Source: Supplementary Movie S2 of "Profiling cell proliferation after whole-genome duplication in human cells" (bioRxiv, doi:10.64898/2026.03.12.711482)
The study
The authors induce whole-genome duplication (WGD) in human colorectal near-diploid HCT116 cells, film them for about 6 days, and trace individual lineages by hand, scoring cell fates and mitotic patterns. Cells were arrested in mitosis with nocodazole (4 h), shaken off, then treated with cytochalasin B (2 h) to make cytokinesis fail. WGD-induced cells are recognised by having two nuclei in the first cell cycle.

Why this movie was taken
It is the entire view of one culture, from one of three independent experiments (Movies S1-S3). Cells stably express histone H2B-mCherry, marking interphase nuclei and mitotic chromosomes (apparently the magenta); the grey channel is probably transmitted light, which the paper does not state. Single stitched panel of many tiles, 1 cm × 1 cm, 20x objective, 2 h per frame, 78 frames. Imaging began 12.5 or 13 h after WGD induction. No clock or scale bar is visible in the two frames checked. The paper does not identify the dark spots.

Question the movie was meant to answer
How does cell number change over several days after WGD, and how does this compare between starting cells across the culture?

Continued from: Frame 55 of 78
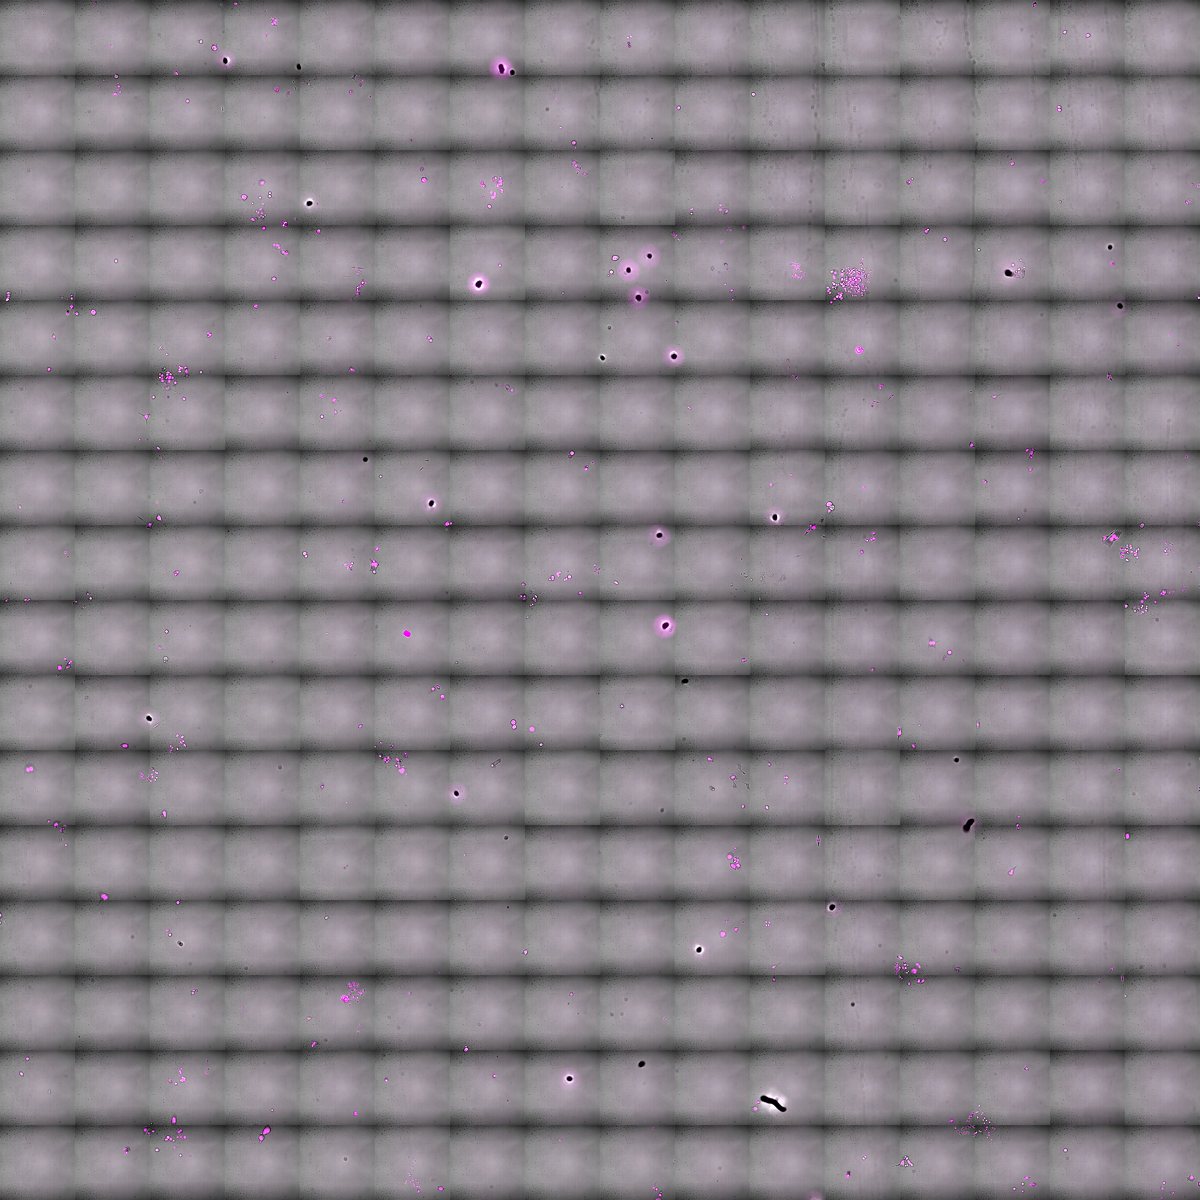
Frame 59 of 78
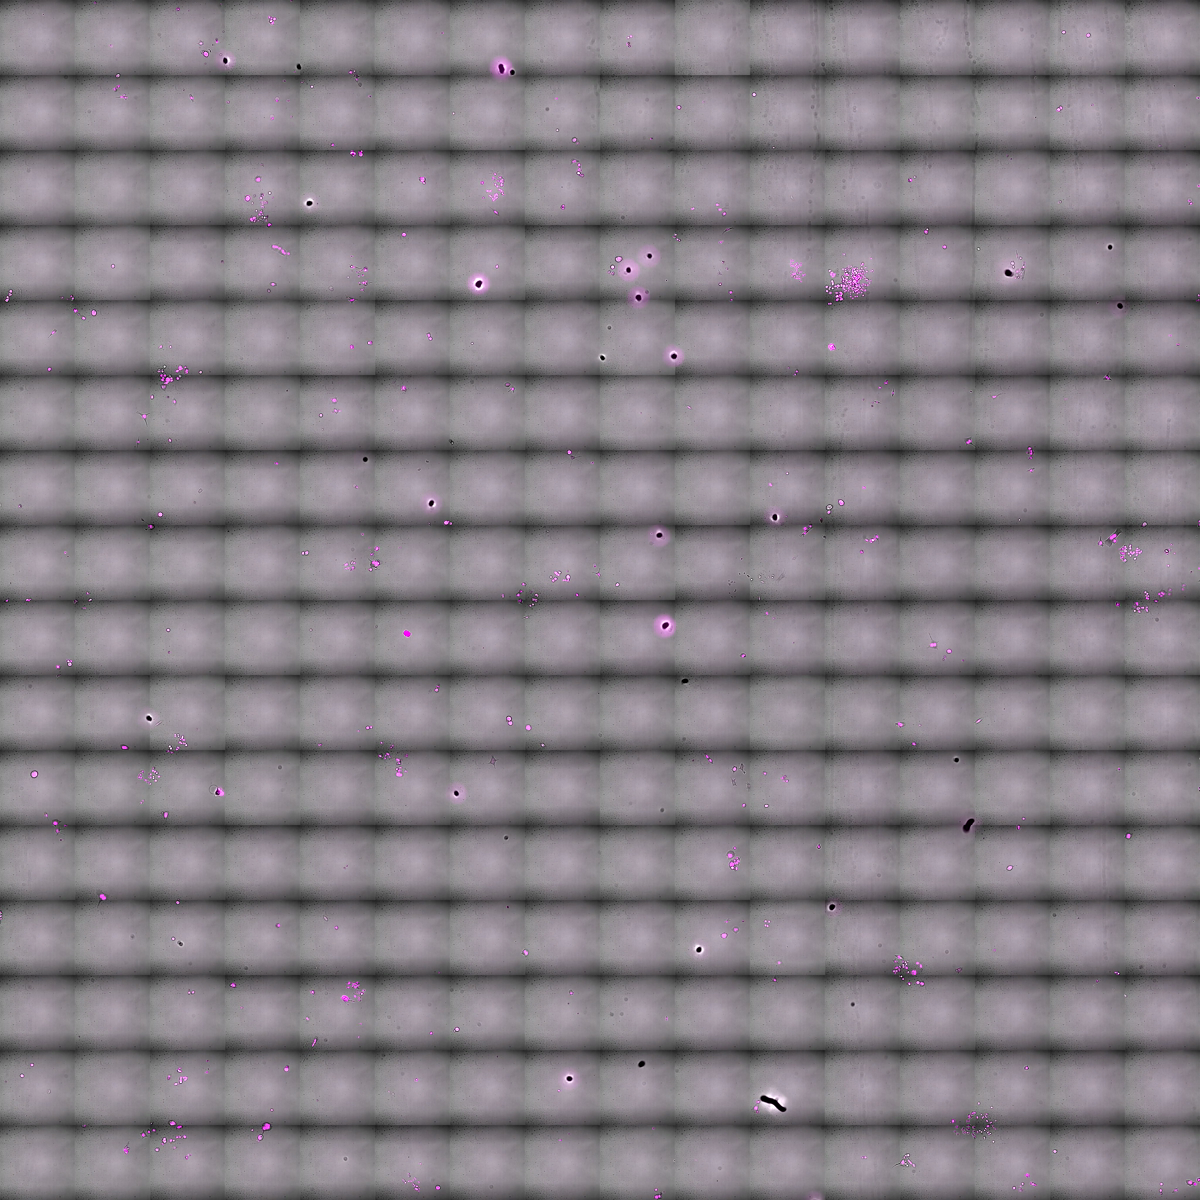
The dividing families add cells over these 8 h, to about 129 h after induction, roughly half an HCT116 cycle. The densest colony's H2B-mCherry area rises by about a tenth and several smaller colonies by about a fifth, so births outpace losses at these sites. Tightening alone would not enlarge the area that nuclei cover.

The giant cells are where fates turn bad. One with a two-lobed nucleus goes round with a bright rim at about 127 h, so it has loosened its hold on the substrate, for mitosis or for death; two daughters, or none, would decide. The solitary mottled giant drifts about 250 µm, most of it in the last 4 h, still round and undivided. Having shown mottled chromatin for about 14 h, it is probably dead or dying and coming off the substrate rather than crawling.

At least two loose groups end with fewer visible nuclei, again compatible with attrition or dispersal. Conversely, a large bright body and a small group at a tile seam appear within the last 2 h, too abruptly for proliferation; they are probably shed material.

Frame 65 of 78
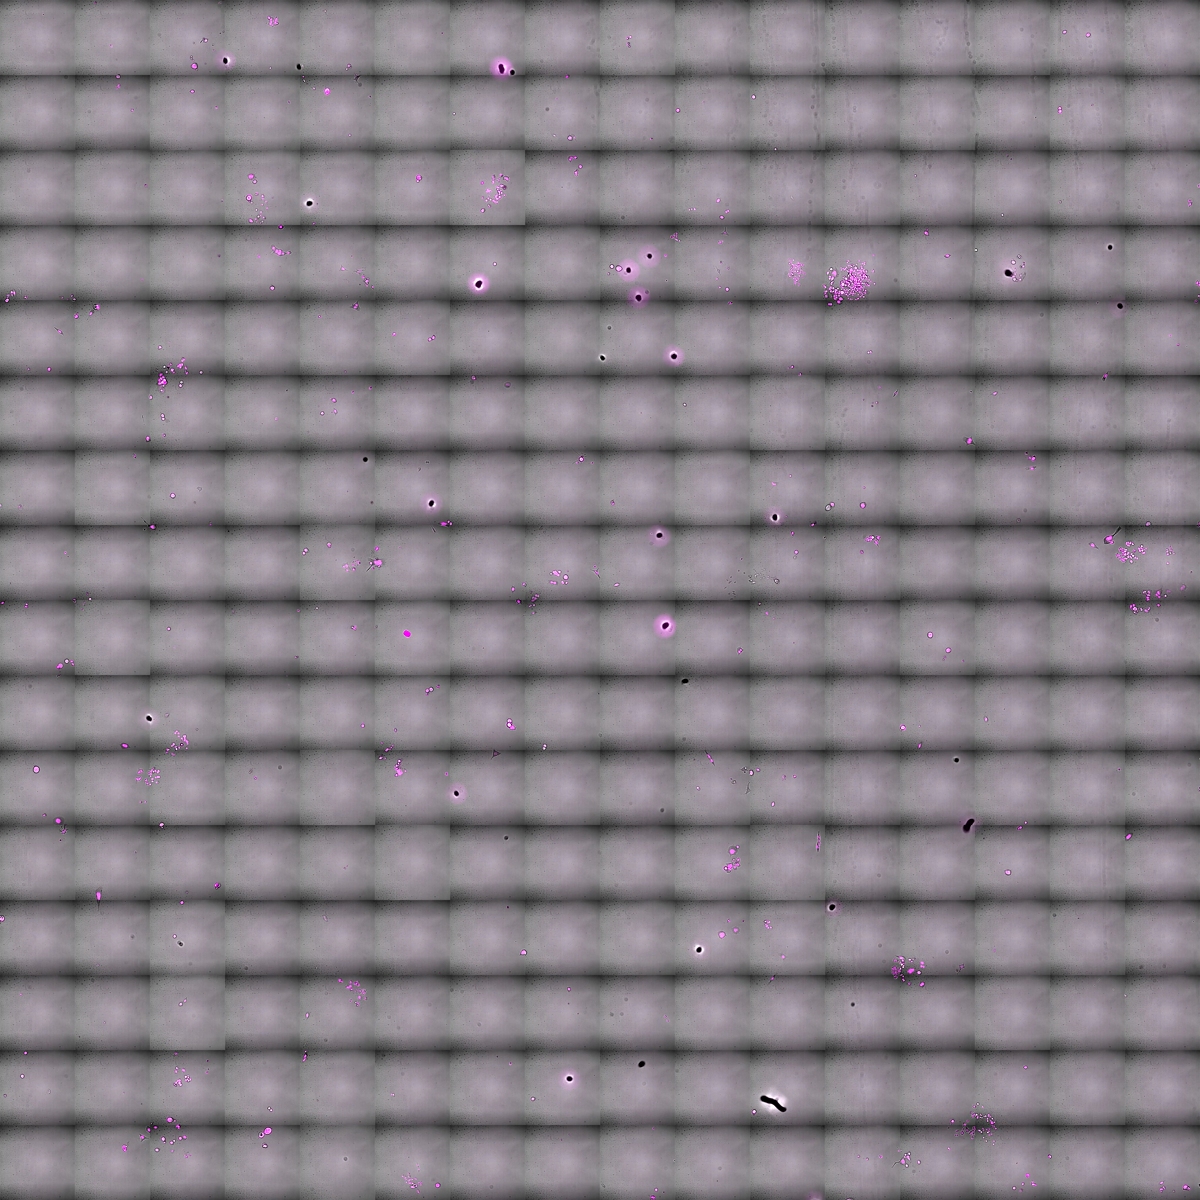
Several families grow strongly over these 12 h, to about 141 h after induction, roughly two-thirds of an HCT116 cycle. The densest colony's H2B-mCherry area rises by about a fifth, with more cells along one edge. A second large colony gains about a third in area, and the late-settled families nearly half, so the youngest and sparsest colonies are now growing fastest in proportion.

Both mottled giants go. The solitary one has drifted off by about 133 h, and the one beside a small colony is gone at the same time, leaving only smaller nuclei there and no giant daughters. Detachment after death or failed mitosis explains both better than division, and it accounts for that colony looking more open.

One large round cell with a bright rim stays round and single throughout. Normal mitosis takes about an hour, so prolonged mitotic arrest, or detachment with or without death, is likelier than ordinary division. Some loose groups also thin. A dark body with H2B-mCherry signal is gone within the first 2 h, consistent with drifting material.

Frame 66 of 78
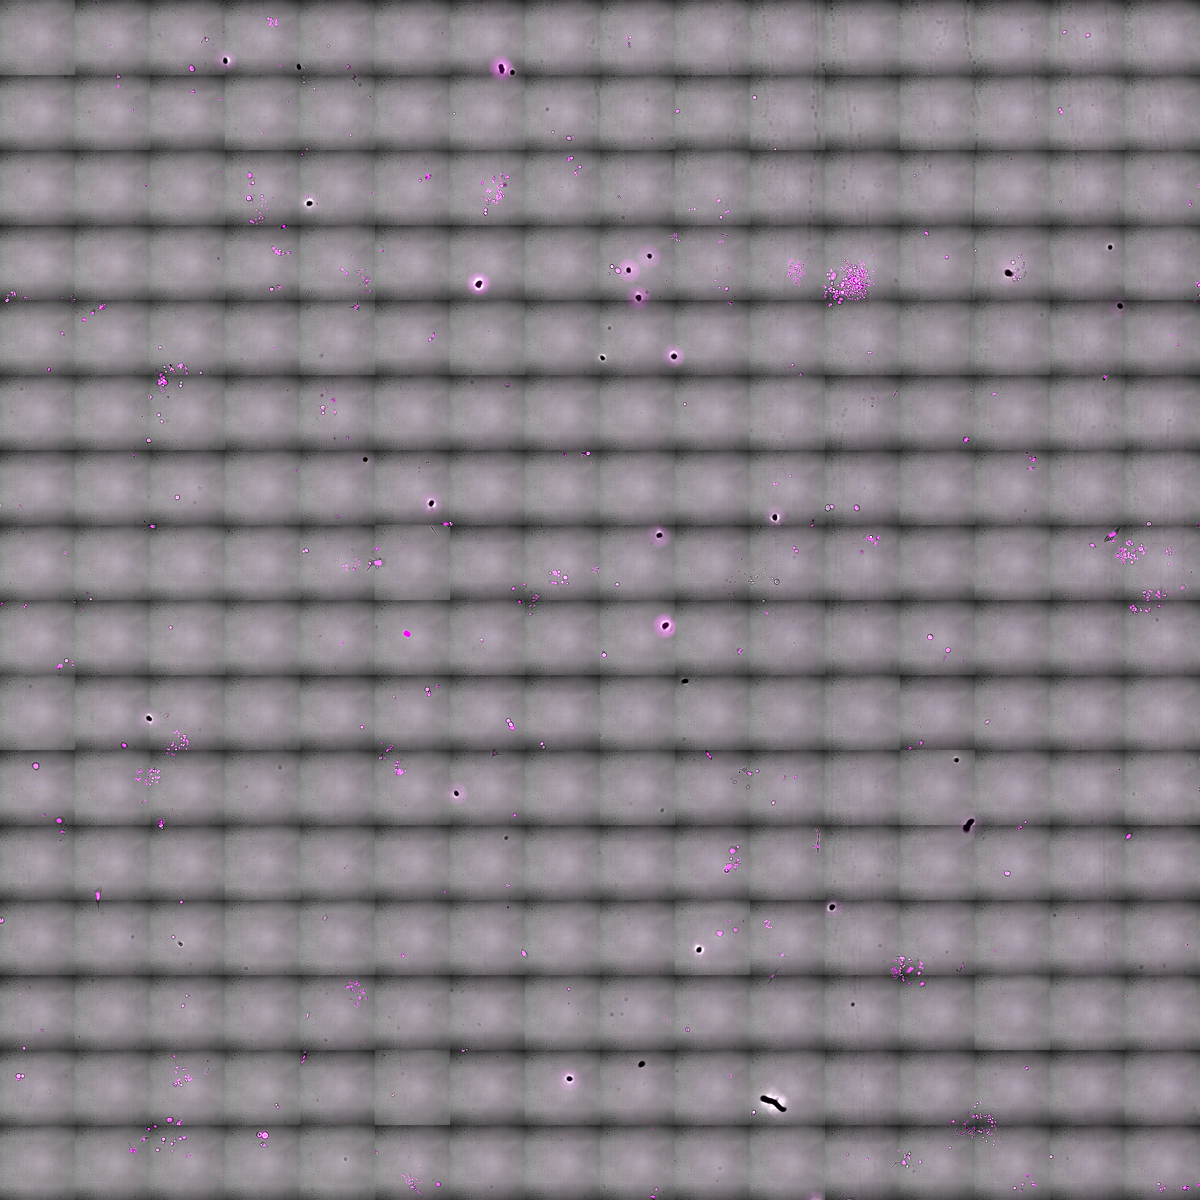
Two hours are short for net growth, and the families mostly hold their membership to about 143 h after induction, while individual cells change their grip on the substrate. The densest colony and the second large colony each change by little more than their scatter; the second colony has lost no nuclei.

Just outside that second colony, one round bright-rimmed body becomes two adjacent ones of similar size. That is what a division into two daughters would look like, although separation of two overlapping cells would look the same. A solitary cell that had been flat and well spread draws in its edges, as on entering mitosis but also on detaching. Another goes from round to irregular without a clear second nucleus, which fits respreading. The large round cell with a bright rim stays single, still favouring arrest or detachment over ordinary division.

One bright body, present only at the previous time point, is gone, while a larger one appears roughly 0.7 mm away beside a round cell at a tile seam. Shed material has probably drifted, so I would score neither a death nor a birth.

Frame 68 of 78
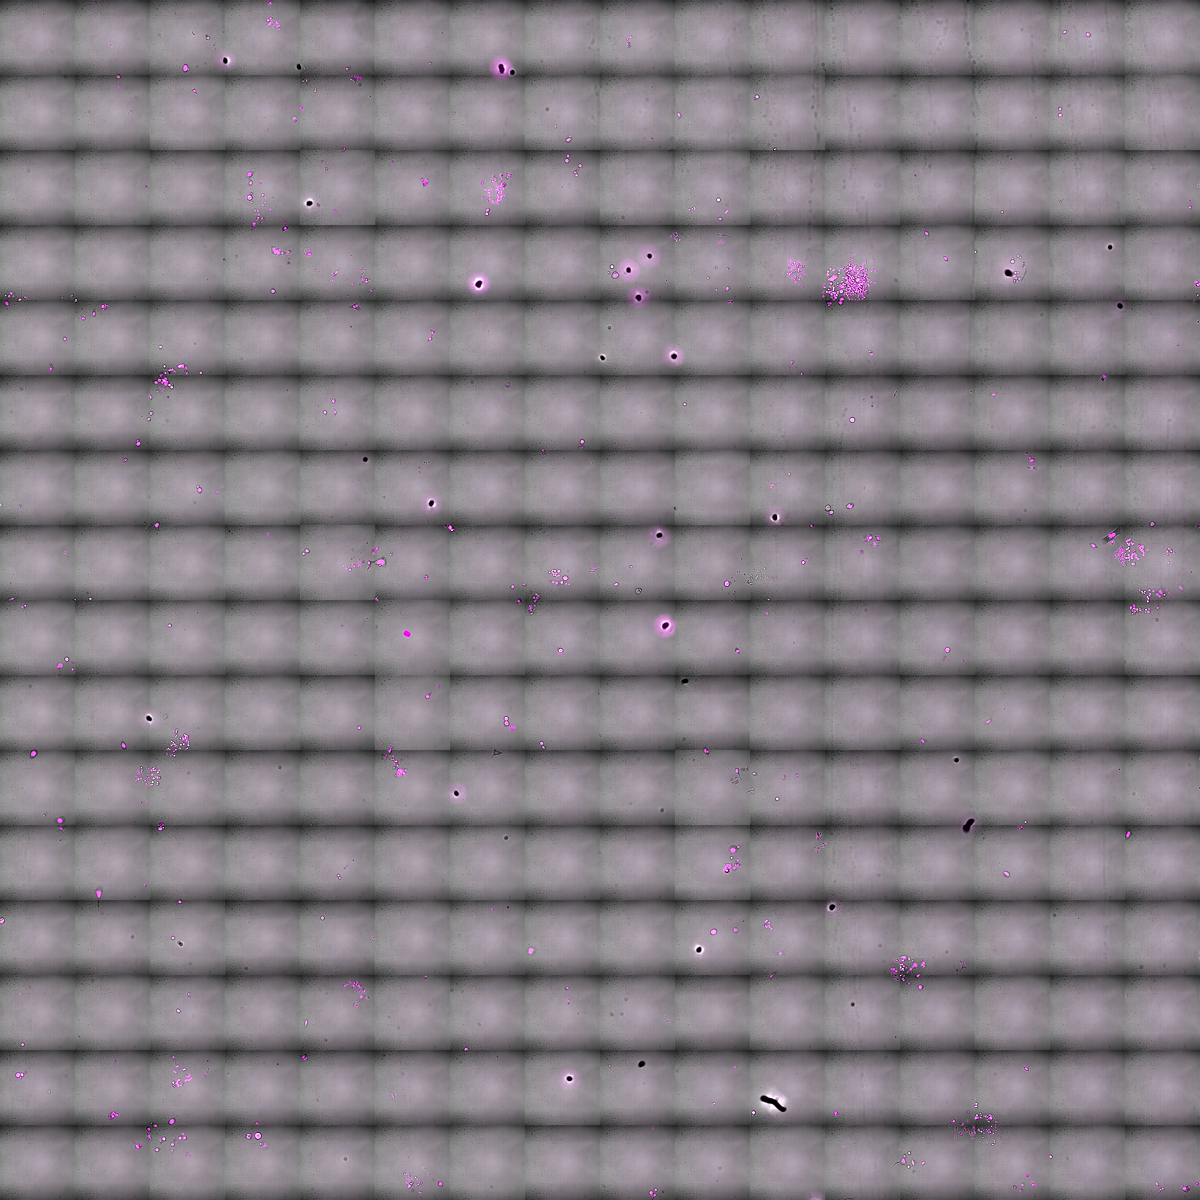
The larger colonies keep adding cells over these 4 h, to about 147 h after induction. H2B-mCherry area rises by about 7% in the densest colony and by about 15% in the second large colony and in the opened island, more than their scatter, so births continue in all three. Crowding has not yet stopped them.

The solitary spread cell that had drawn in rounds up completely, then is gone by the end with no daughters in its place. Rounding followed by loss fits detachment, perhaps after a failed mitosis or at the start of death, more than a successful division. The two adjacent bodies outside the second large colony are still two, which strengthens division there.

In one tiny group, two round bodies that were already separate move clear of a brighter third. No birth is needed to explain that.

Several other bodies vanish while new ones appear on empty substrate, mostly for a single time point. Drift of loosely attached cells and fragments explains this better than birth and death, and makes late singles poor evidence of lineage fate.

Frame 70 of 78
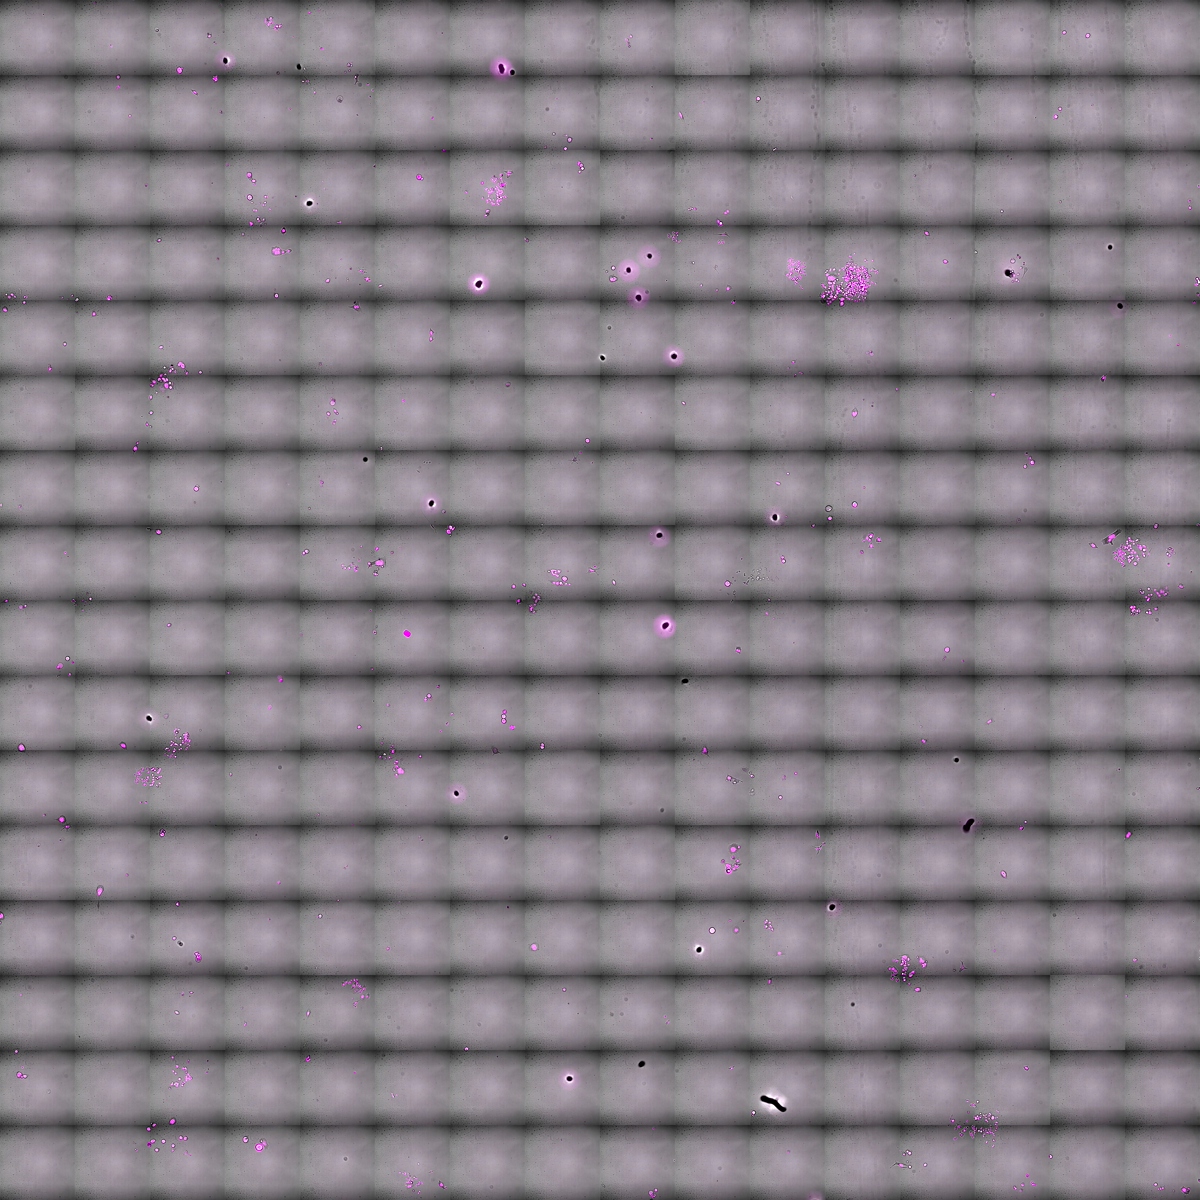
The colonies go on growing over these 4 h, to about 151 h after induction, while some solitary cells lose their grip. The two late-settled families gain about a fifth in H2B-mCherry area, the second large colony about a tenth, and the densest colony about 6%. The slower proportional gain at the densest site may reflect overlapping nuclei as much as fewer births.

One large solitary cell beside a dark body becomes fully round with a bright rim within the last 2 h, after days with an enlarged nucleus typical of these undivided cells. That fits mitotic entry, but also detachment or early death; two lasting daughters, or none, would decide.

In the tiny group of two round bodies and a brighter one, all three persist, so they are probably attached cells rather than passing debris, though this does not show that they arose by division. A few irregular clumps appear on empty substrate at single time points and are gone 2 h later. Such shed material is now common, a sign that cells are being lost from the culture even while colonies expand.

